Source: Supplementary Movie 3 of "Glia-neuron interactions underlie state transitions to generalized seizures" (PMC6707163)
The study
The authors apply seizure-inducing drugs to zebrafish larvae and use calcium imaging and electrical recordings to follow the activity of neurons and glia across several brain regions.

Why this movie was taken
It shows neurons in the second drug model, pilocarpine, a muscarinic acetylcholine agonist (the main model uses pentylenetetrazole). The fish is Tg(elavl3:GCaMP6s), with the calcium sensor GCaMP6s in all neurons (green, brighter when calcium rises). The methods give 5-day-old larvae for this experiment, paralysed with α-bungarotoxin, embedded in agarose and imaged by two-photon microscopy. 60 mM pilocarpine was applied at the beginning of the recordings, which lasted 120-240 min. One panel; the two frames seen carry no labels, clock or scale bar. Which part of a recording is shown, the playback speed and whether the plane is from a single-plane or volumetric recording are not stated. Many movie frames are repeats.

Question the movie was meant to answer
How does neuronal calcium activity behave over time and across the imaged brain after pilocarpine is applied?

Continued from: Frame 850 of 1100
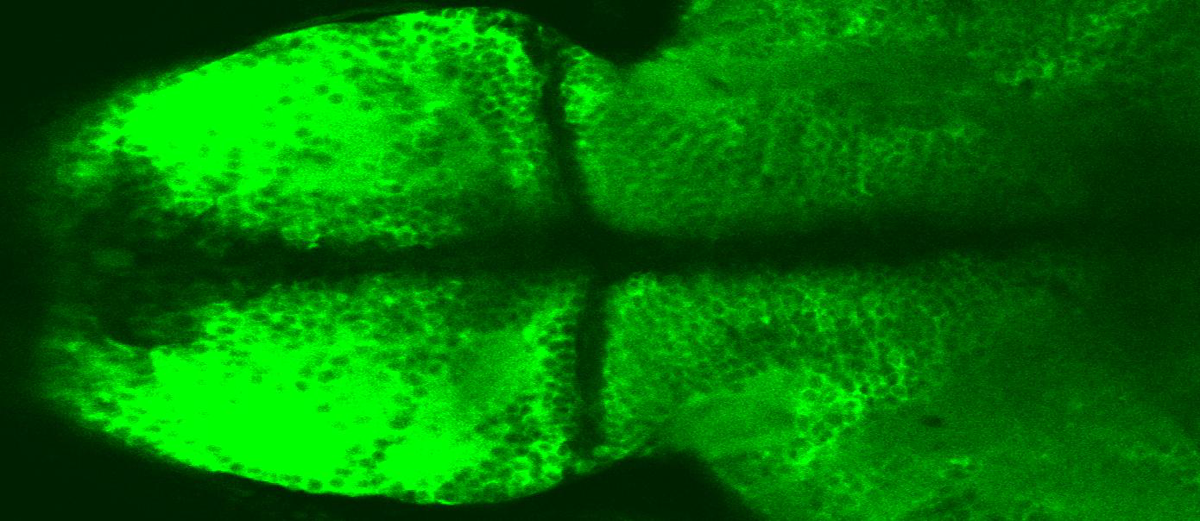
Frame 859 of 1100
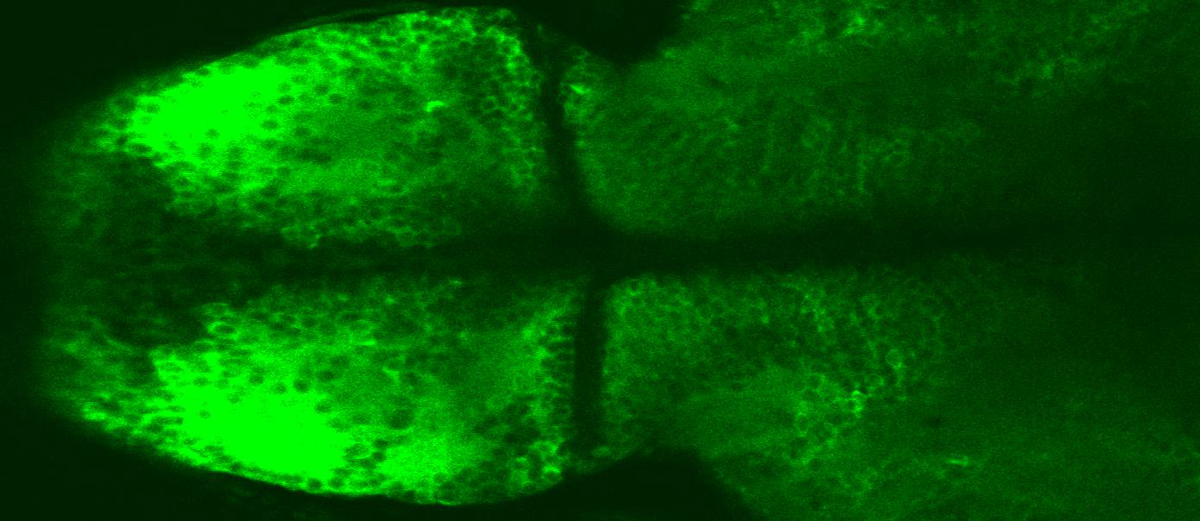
Telencephalic neurons keep clearing calcium after the seizure-like event, and the remaining high signal contracts to a front lateral core in each hemisphere. The decline is smooth and bilateral. Rear and inner neuropil dims, dark nuclei become distinct, and the saturated cores shrink from their rear and inner edges. The wedge's side starts with the larger saturated territory and keeps more of it at the rear, although both cores lose a similar fraction. With no fresh surge, extrusion and reuptake now probably outpace calcium entry. The late-recruited front circuits may still fire a little or may have peaked higher; saturation hides which.

Behind the gap, neurons are also falling toward low calcium. The somata bordering the midbrain neuropil on the wedge's side fade too, but remain brighter than the neuropil beside them, which fits the slow clearance I proposed better than continued group firing.

One elongated neuron in the rear telencephalon of the cluster's hemisphere stands out again as its neighbours dim. The same cell was already bright before the event and was then hidden by saturation, so it is being unmasked rather than newly firing. A short bright cell in the wedge-side midbrain may be another such case.

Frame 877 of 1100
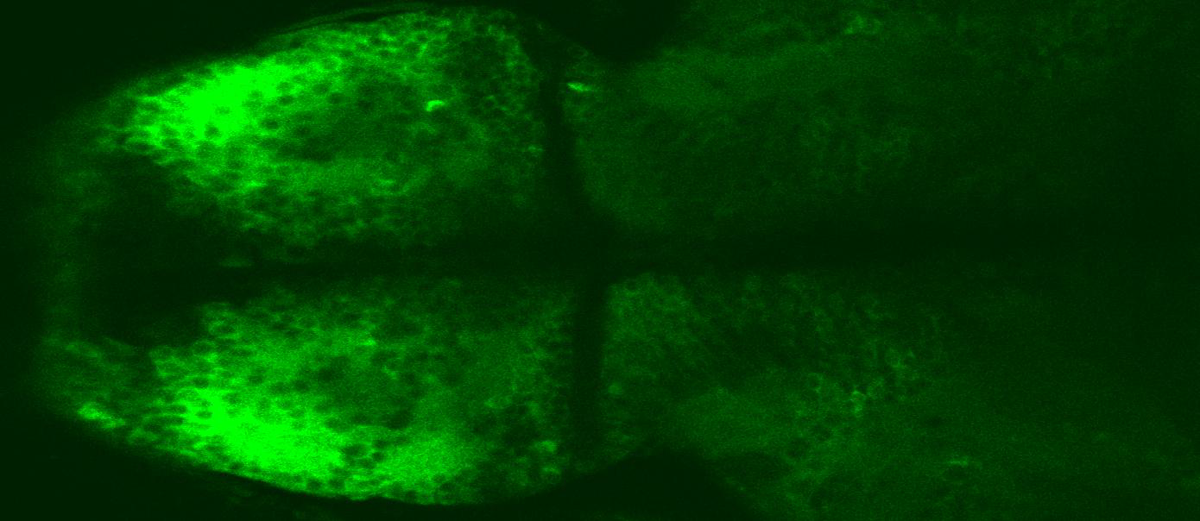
Neurons across the imaged brain keep returning toward low calcium after the seizure-like event, with no fresh surge. The front lateral telencephalic cores shrink and break up on both sides, and nuclei once hidden by saturation show again as dark centres, so cytosolic calcium is probably being cleared from most cells there. By the end their decline is levelling off well above the surroundings. In the wedge's hemisphere, a diffuse rear lateral neuropil patch also outlasts its surroundings. Slow clearance from a high peak could explain these remnants, as could weak residual firing.

Behind the gap, neurons fall to a dim, quiet state, with faint signal left mainly in wedge-side periventricular and midbrain-border somata. This fits post-seizure depression, perhaps from potassium currents, transmitter depletion or strong inhibition, but low calcium alone cannot show that these cells are unable to fire.

The elongated telencephalic neuron stays bright without flickering, as expected for a steadily bright cell, while the short wedge-side midbrain cell fades. The widening frontal cleft probably reflects a continuing focus shift.

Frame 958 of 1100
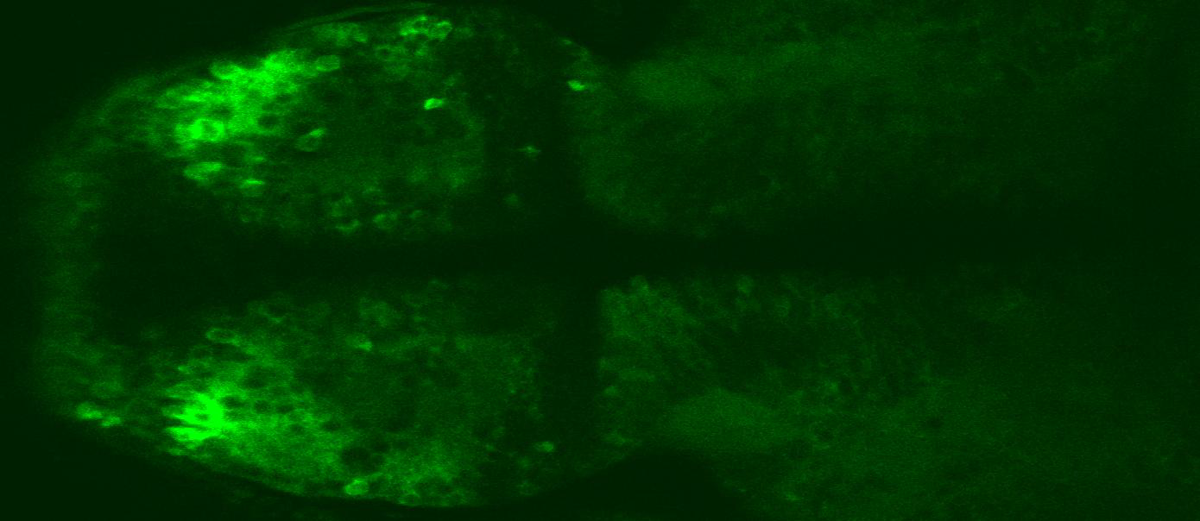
The front lateral networks do not simply let go of the seizure-like event: they hold, then begin to flicker. Both telencephalic cores stay on an almost flat plateau until about frame 910, while calcium elsewhere continues to fall. From about 925 each core starts to swing from step to step, brightening and collapsing repeatedly around a declining average. In the wedge's hemisphere the rear of the core drops and refills several times, and the interval happens to end in one of its low phases, with a small bright patch left at its front.

A flat hold is hard to explain by clearance alone, so these neurons probably keep firing, at first steadily and then in separate short bursts. The two hemispheres flicker without a clear common rhythm, so the front circuits act as independent local generators rather than a coupled pair. Saturation hides some of the earlier plateau.

Rear lateral territories sink to about their level before the bursts began, although a few somata at the cluster's edge remain bright. Behind the gap, the midbrain-border somata finish fading and no group is recruited, so that region stays quiet. The elongated telencephalic neuron remains bright throughout, more like strong expression or poor health than renewed firing.

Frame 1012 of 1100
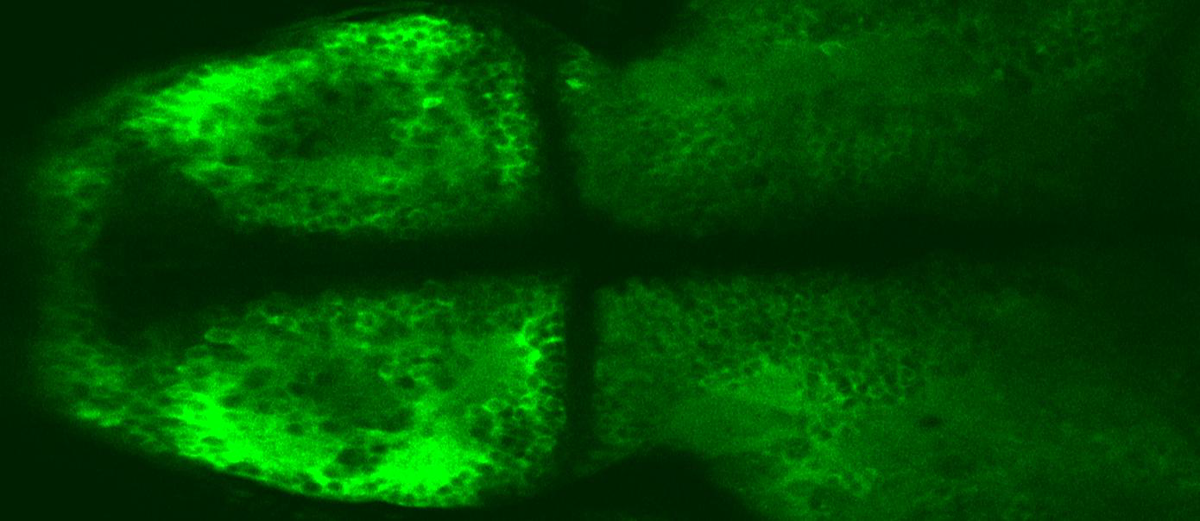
Telencephalic circuits are rebuilding, and the quiet period after the seizure-like event is ending. The front lateral networks continue their short bursts: in the wedge's hemisphere the core collapses to its small front patch and refills several times, and the opposite core fluctuates on its own. Their average level rises little in the cluster's hemisphere, and the swings shrink from about frame 1000 as activity becomes more continuous.

The lasting change is at the rear. From about 960 the rear lateral wedge and the rear cluster climb on both sides, roughly doubling by the end, and inner telencephalon and the rear margins follow. Front circuits therefore stay active through the trough while the rear pair recovers, so the front may help re-excite it, though both could simply be released as inhibition or potassium currents left by the seizure wane. Pilocarpine presumably still promotes excitation.

Behind the gap, neuropil and somata rise modestly on both sides, more on the wedge's side, mostly late. Packed cells filling the rear telencephalic margins partly reflect a focus shift, so their recruitment is uncertain.

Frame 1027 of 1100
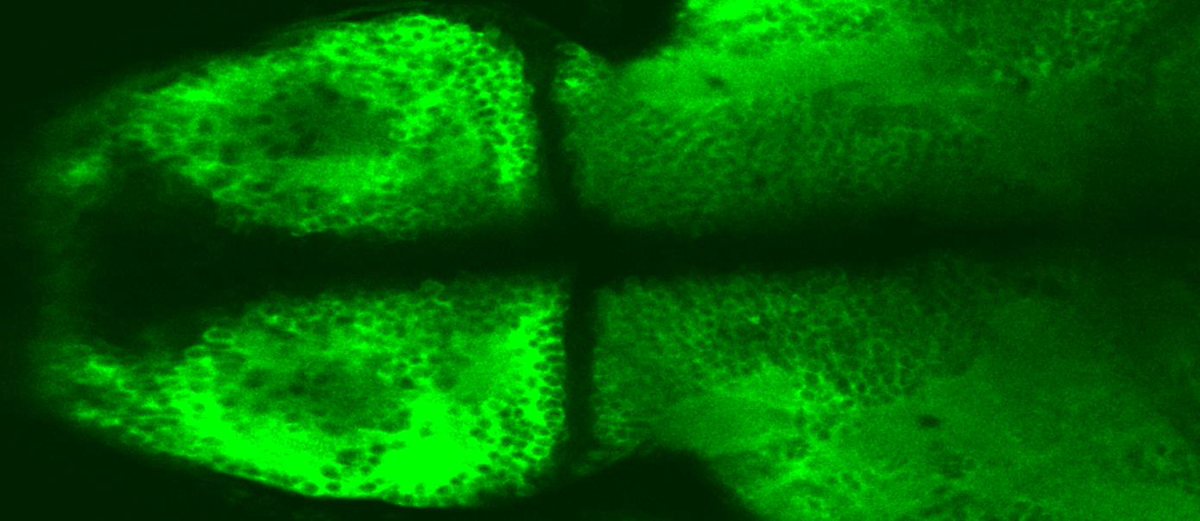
A second generalised event appears to be starting, and this time the midbrain opposite the wedge shows the first strong surge behind the gap. Telencephalic neurons build up without a pause: the rear lateral territories of both hemispheres and the inner neuropil climb steadily, with the wedge highest, while the front core fades slightly in the cluster's hemisphere and recovers in the other. Somata along the rear margins brighten while keeping their ring outlines, so their recruitment, which I left uncertain, now looks real. Midbrain neuropil on both sides creeps up with them.

After that gradual build-up, lateral midbrain neuropil and nearby cells on the cluster's side jump abruptly in the last step, while wedge-side neuropil rises more moderately, far back too. The first event favoured the wedge side here, so the midbrain has no fixed leading side. Probably whichever local network has recovered most from inhibition or adaptation crosses threshold first under shared long-range excitation, with pilocarpine keeping that threshold low. Because the rear telencephalon was already strongly active, the midbrain jump need not be the origin.

Periventricular somata rise only modestly, and frontal medial tissue stays dim, so these groups again join weakly.

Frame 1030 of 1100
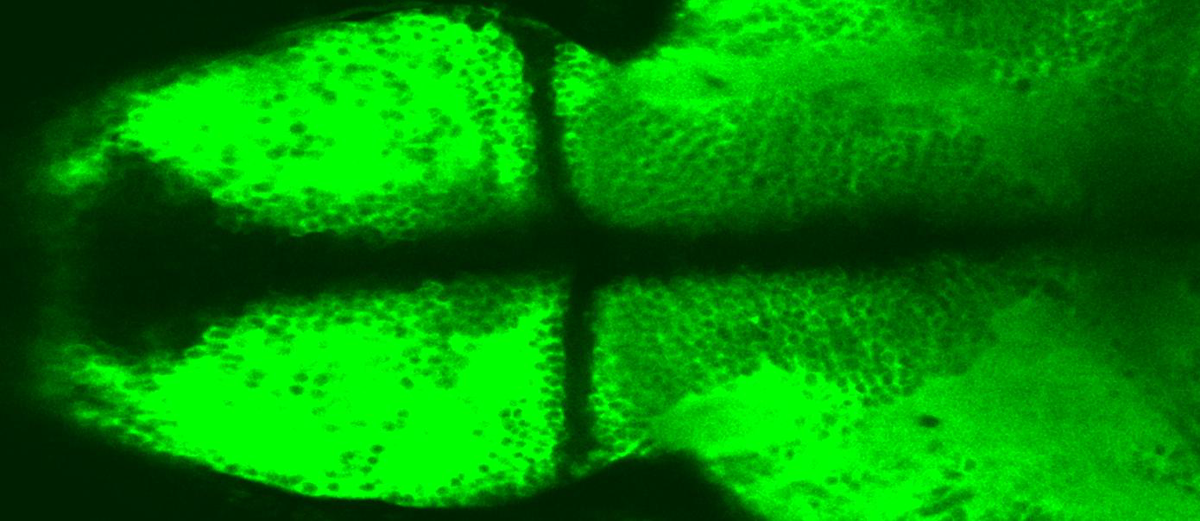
The second generalised seizure-like event has now fully ignited. Telencephalic neurons and neuropil in both hemispheres go from patchy activity to near-uniform saturation within about four movie frames, including the inner neuropil that had been dimmest, and stay there. Cells along the medial margin keep their outlines across the jump, so this is a calcium rise and not a focus shift. They brighten much less, so the margin again joins weakly.

As in the first event, midbrain neuropil flared before the telencephalon filled completely, although on the opposite side and after the rear telencephalon was already active. The wedge-side midbrain has now caught up and become the brighter one, with saturated lateral neuropil and raised signal far back, so the other side's advantage was an early lead and not a lasting bias. The all-at-once filling suggests that circuits primed by the gradual build-up crossed threshold together, probably through commissural and long-range excitation that outran inhibition.

Periventricular somata behind the gap also brighten on both sides, more than the weak rise I last described, but stay well below saturation.

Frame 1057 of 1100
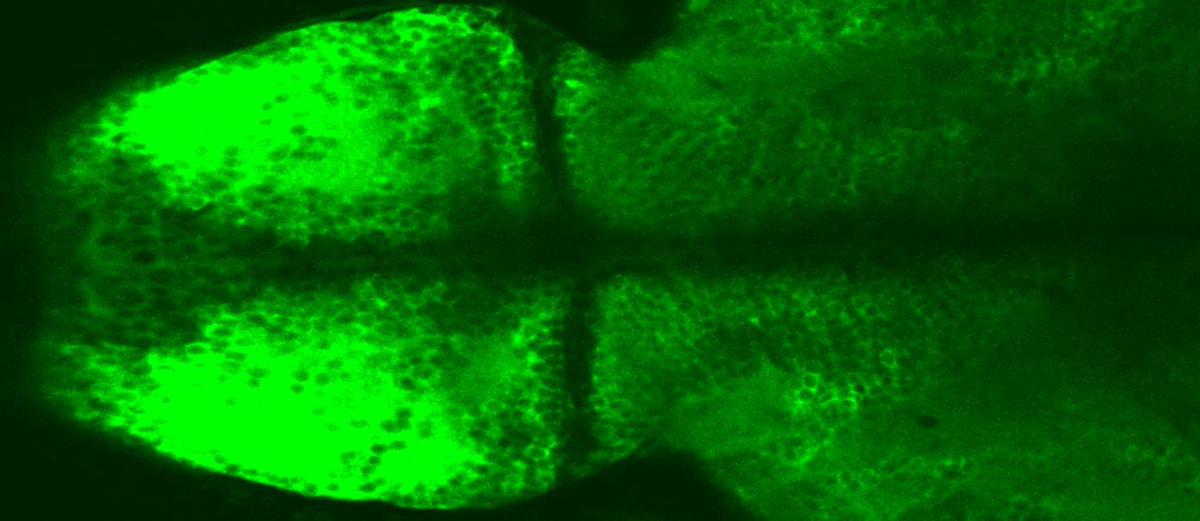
The second generalised seizure-like event is winding down in nearly the same order as the first, so termination looks more stereotyped than ignition. Lateral midbrain neuropil on both sides starts to fall at once, leaving saturation within a few frames and losing most of its excess calcium by the end, while telencephalic neurons at first stay saturated or fill further. Midbrain signal is half gone about 20 to 22 frames after its peak in this event and 20 to 24 in the first. Telencephalic calcium then drains smoothly, with dark nuclei re-emerging from the rear and inner margins, leaving front lateral cores. The wedge hemisphere's core shrinks more slowly and reaches further back.

This shared order despite opposite midbrain leads suggests that regional properties, such as recurrent wiring, potassium currents or calcium clearance, set how long each area stays high. The saturated cores could still be firing, as their late hold after the first event suggested.

Somata bordering the wedge-side midbrain neuropil again outlast it as bright rings, fading only later, which supports real firing there with slower somatic clearance. Frontal medial cells fill the cleft abruptly, probably through a focus shift, and stay dim.

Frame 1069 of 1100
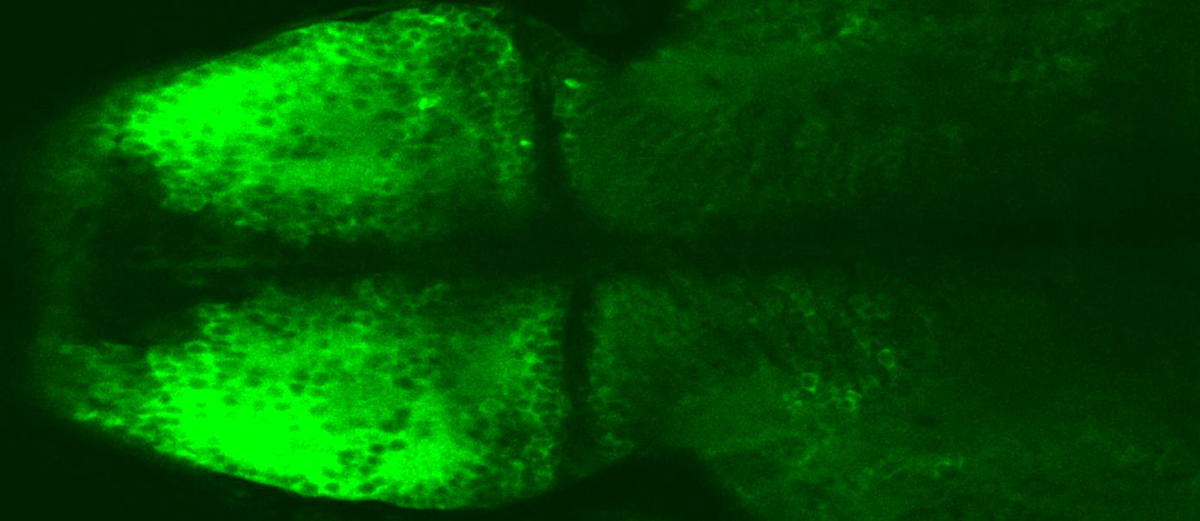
Telencephalic neurons continue to clear calcium after the second seizure-like event, with no fresh flare interrupting the smooth bilateral fall. Dark nuclei re-emerge through the inner and middle territories, and saturation contracts to front lateral cores. The wedge hemisphere again lags, its rear lateral patch outlasting its surroundings as it did after the first event. That repetition supports fixed regional properties, such as recurrent wiring or clearance capacity, setting the time course, although weak firing inside the saturated cores cannot be excluded.

Behind the gap, neurons approach the dim state seen after the first event, and the wedge-side midbrain-border somata dwindle to a few rings. This probably marks another post-seizure depression, a low-activity state that was reversible last time.

In the cluster's hemisphere, a few compact telencephalic cells stand out as their neighbours dim; they are more likely unmasked steady cells than new firing. Frontal medial outlines fade and the cleft reopens, probably because tissue again leaves focus.

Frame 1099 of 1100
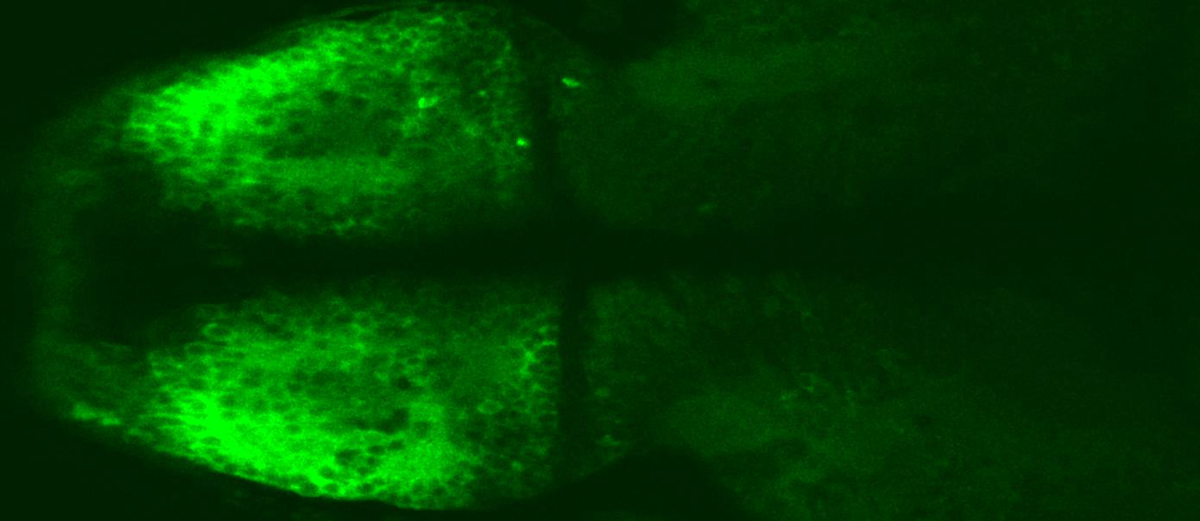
Telencephalic neurons stop clearing calcium before the movie ends: their fall is fastest early, slows, and from about frame 1087 is nearly flat well above the low point between the events. No third event has begun. Inner territories dim first, and the saturated front lateral cores break into cytosolic rings around dark nuclei on both sides, then hold their brightness. The wedge hemisphere's rear patch also loses saturation, so its lag narrows. Clearance alone should keep falling, so continued firing probably supports this plateau, much as the front cores held after the first event.

Behind the gap, neurons are dim on both sides, and the midbrain-border somata have nearly faded, again after their neuropil. The compact cells in the cluster's hemisphere stay bright as their neighbours dim, supporting unmasking over new firing.

Overall, weak bilateral coupling of the rear telencephalon grew into repeated bilateral bursts and then two generalised seizure-like events, separated by an interval in which the midbrain was quiet but front telencephalon kept firing. Pilocarpine probably lowered the threshold for spread while post-seizure braking restored quiet, though this movie has no confirmed drug-free comparison.

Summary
GCaMP6s reports cytosolic calcium, which rises in larval neurons when spikes and synaptic input open calcium channels; inhibition and adaptation normally keep such activity local. Pilocarpine probably tips this balance through muscarinic receptors, for example by suppressing M-type potassium current (shown in rat neurons, PMC10287826). No clock is shown, so times are frame numbers.

The regions behind the telencephalon started moderately bright and fell within about 9 frames. Until about 652, telencephalic neurons fired singly or in local clusters, and cells behind the gap flared occasionally, on both sides near 207. The two rear lateral telencephalic territories fluctuated together weakly throughout. From 655 they burst together at least eight times by 801, generally more strongly later. At 815 a burst failed to stop: it spread from rear to front by 821, reached the midbrain at 823 and filled the telencephalon by 827. The midbrain was nearly quiet by 877, but front telencephalic cores held to about 910 and then flickered in short bursts. Rear territories rebuilt from about 960, and a second generalised event ignited at 1027–1031. By 1087 telencephalic calcium had settled on a raised plateau.

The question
The movie answers the question partly. Neuronal calcium escalates in steps: weakly coupled local firing, repeated bilateral bursts confined largely to rear telencephalon (655–801), then two generalised seizure-like events. Events engage nearly the whole telencephalon and the lateral midbrain neuropil, while periventricular and frontal medial cells join less. Midbrain neuropil falls to half in 20–24 frames in both events, front lateral telencephalon in 36–40.

This is one fish with no confirmed drug-free comparison, so pilocarpine's causal role is not shown. Saturation hides peak sizes, a drifting focal plane limits single-cell claims and may contribute to the slow rise behind the gap, and unknown timing prevents rates in seconds. Without electrical recording, "seizure-like" rests on calcium alone.

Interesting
First, both events follow strong rear telencephalic activity. In pentylenetetrazole seizures, another group also found telencephalic initiation and front-to-back spread (PMC6424556), yet in this paper's pentylenetetrazole movie the midbrain and hindbrain surge more strongly than the telencephalon at the first event and before it at the second. The leading region may therefore depend on drug, fish or plane. I am confident of the order in the first event here, less of its generality; faster imaging across fish would test it.

Second, the rear pair was coupled before any burst (zero-lag correlation about 0.45–0.83, rising to 0.96 during bursts). Seizure-like synchrony may amplify an existing commissural or shared-input link. Confidence is moderate; cutting the commissure would separate the two.

Third, front lateral telencephalon kept firing after the first event, apparently without left-right synchrony, while the midbrain was silent. It could be a persistent focus that helps restart seizures, although the rear climb was what preceded the second event. Confidence is low; silencing the front between events should delay recurrence if it is needed.

